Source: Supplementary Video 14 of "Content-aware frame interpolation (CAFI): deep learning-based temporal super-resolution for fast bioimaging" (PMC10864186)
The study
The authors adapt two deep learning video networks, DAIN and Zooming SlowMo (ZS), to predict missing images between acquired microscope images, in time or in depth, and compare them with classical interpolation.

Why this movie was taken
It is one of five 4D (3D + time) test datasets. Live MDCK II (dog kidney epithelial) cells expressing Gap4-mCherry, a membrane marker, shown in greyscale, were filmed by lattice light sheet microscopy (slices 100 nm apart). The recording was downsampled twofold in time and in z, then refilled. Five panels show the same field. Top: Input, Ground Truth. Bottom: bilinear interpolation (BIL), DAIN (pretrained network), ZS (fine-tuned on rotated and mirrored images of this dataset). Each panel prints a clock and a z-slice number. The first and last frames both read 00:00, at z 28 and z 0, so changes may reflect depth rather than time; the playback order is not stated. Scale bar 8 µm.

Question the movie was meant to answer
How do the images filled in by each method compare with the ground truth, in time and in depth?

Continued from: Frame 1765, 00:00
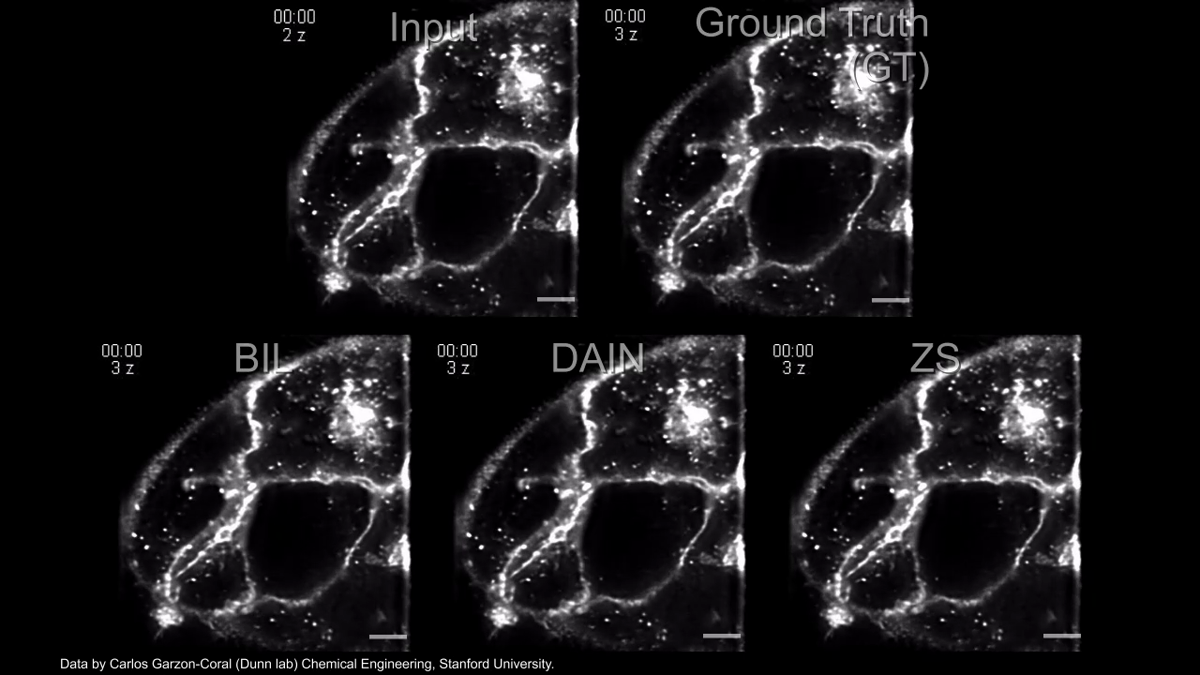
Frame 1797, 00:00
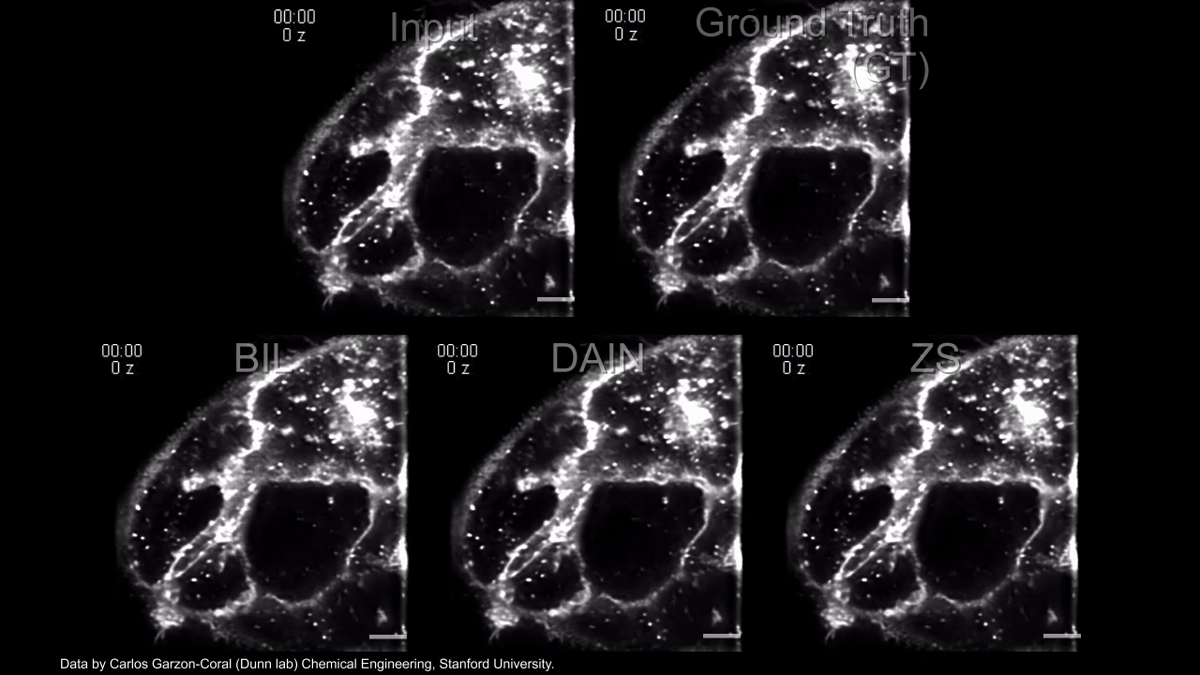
The clock stays at 00:00 as the plane steps from z 3 to z 0, about 0.3 µm, so this is still anatomy rather than movement. The contacts begin to slant: the haze around the three-way vertex spreads into the upper cell, and the upper-middle contact gains a diffuse band, as when a section grazes tilted or overlapping membranes.

The angular node merges into a bright patch, while the paired strands below it separate around a narrow dark slit. This supports a looped contact or pocket, perhaps a lateral intercellular space or a sliver of neighbouring cell. The left cell's inward process thickens into a club, so it is probably a fold or protrusion rather than a thin tubule. At the wedge's outer tip, a bright cluster bears a few thin spikes into the free space, probably filopodia or retraction fibres near the base.

The upper cell's cytoplasm fills with more, larger puncta around its hub, suggesting a carrier-rich layer. A few puncta enter the middle cell's dark interior, perhaps cytoplasm near its nucleus's edge.

Z 0 is a withheld slice, since Input's image differs slightly from the ground truth; all three methods reproduce the slit, the club and the slanting contacts.

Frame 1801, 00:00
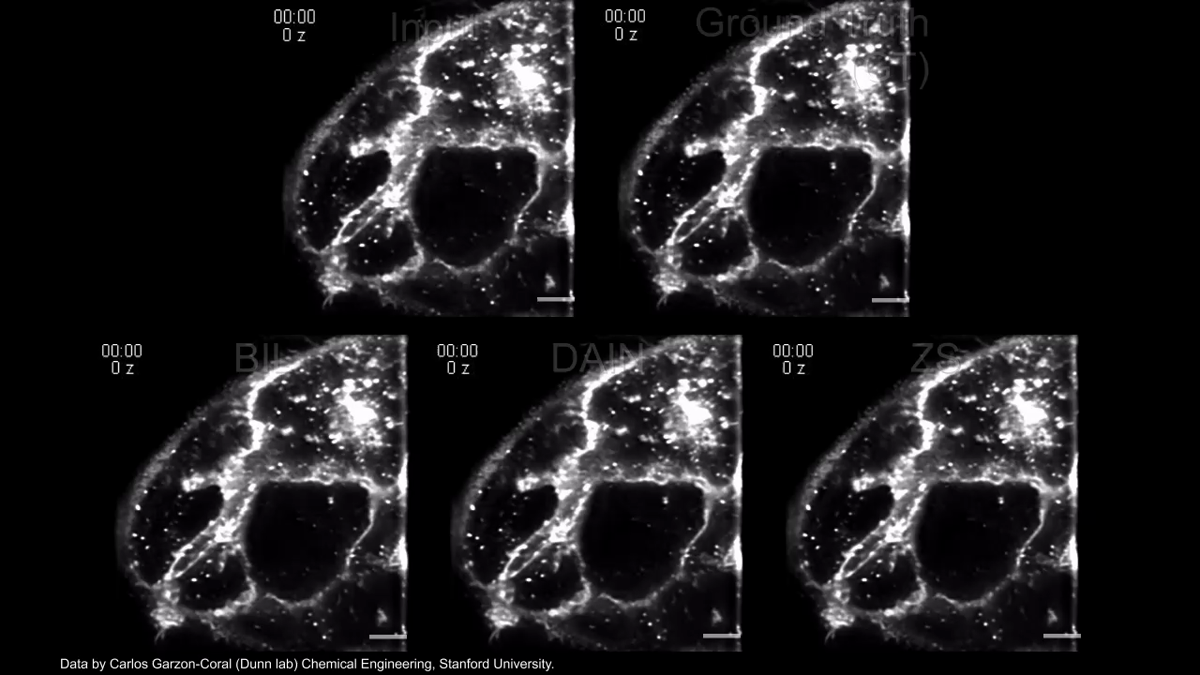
The cells show no change here: each panel repeats its last image, at clock 00:00 and z 0, while only the titles fade. Even the small puncta around the upper cell's hub keep their exact places, although this cell exchanged similar puncta over minutes in the timed part, so this is one held instant and not a pause in membrane traffic.

The junctions, the slit-like pocket between the left cell and the wedge, and the left cell's club-shaped process therefore remain anatomy from a single moment. Whether the pocket opens or the process grows cannot be told, because the timed part showed only z 28.

Input is not quite the same section as the other four panels: it holds the neighbouring acquired slice, while the ground truth and the reconstructions show a withheld one. Their agreement on contacts, pocket and puncta fits the rest of the depth run, where slices 100 nm apart let every method recover nearly everything; the moving vesicles of the timed part were the harder test.

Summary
Four MDCK II cells, and probably a fifth tucked partly beneath them, hold together through lateral junctions while exchanging membrane inside. At z 28, between 00:00 and 08:00 on the main clock, the three-way vertex moves less than a micrometre. The puncta turn over much faster: few still sit at an occupied spot after about four minutes, although their number hardly falls once dimming is allowed for. Carriers probably move, fuse or leave the slice. The late images best match slices about 0.2 to 0.3 µm higher, so slow drift probably explains much of the upper cell's fading perinuclear puncta and the lower-right cell's coarse fringe. The clock then runs backward, replaying the same period.

The rest is depth at 00:00. The section first climbs to z 56, where contacts are gone and only speckled, probably microvillar caps of domed cells remain, then descends to z 0, about 5.6 µm if labels count 100 nm slices. Compact membrane hubs, probably Golgi or recycling endosomes, are clear by z 16. The wedge cell's boundary appears by z 11, and folded contacts and an inward process by z 3.

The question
The movie answers this fairly well. Whether a plane tests the methods depends on the image, not the label: slices with odd labels in the ground truth match Input and are acquired (z 23, 11, 7, 3, 1), while even ones in the depth run, such as z 16 and z 0, are withheld. In depth, all three methods come close to the truth: at withheld slices the mean image error is about a third of that left by Input's neighbouring slice. In time, they preserve junction geometry, but the error falls only about a fifth below simply holding Input's image, because puncta move between acquisitions. ZS and DAIN are slightly better than bilinear, ZS marginally best in time; these differences are small and come from the compressed movie. Near 07:30 all are brighter than the ground truth, because withheld images there dip in brightness. Input's clock disagrees with the others, and the images change more often than the clock steps, so rates are uncertain.

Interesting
First, paired strands around a dark slit separate the left cell from the wedge by z 0, and a club-shaped process enters the left cell. This could be a lateral intercellular space with a neighbour's protrusion, or one folded contact. I am fairly sure of the folding, unsure whose membrane it is. Mosaic labelling in two colours, with an extracellular dye, would tell.

Second, the upper–left contact is nearly straight at z 16 but wavy by z 11 and z 3. Tension may fall with depth, or membranes may interdigitate. The shape change is clear, the cause a guess. Laser cuts at different heights, with myosin and E-cadherin imaging, would test it.

Third, the upper cell gathers a single hub surrounded by puncta over more than two micrometres of depth, from about z 25 to z 0, and the lower-right cell has a similar one. In MDCK cells, common recycling endosomes form a perinuclear cluster (PMC4873671), so this may be a recycling compartment or Golgi, perhaps centred on the centrosome; moderate confidence. GM130, transferrin-receptor, Rab11 and centrosome markers, plus nocodazole, would test it.

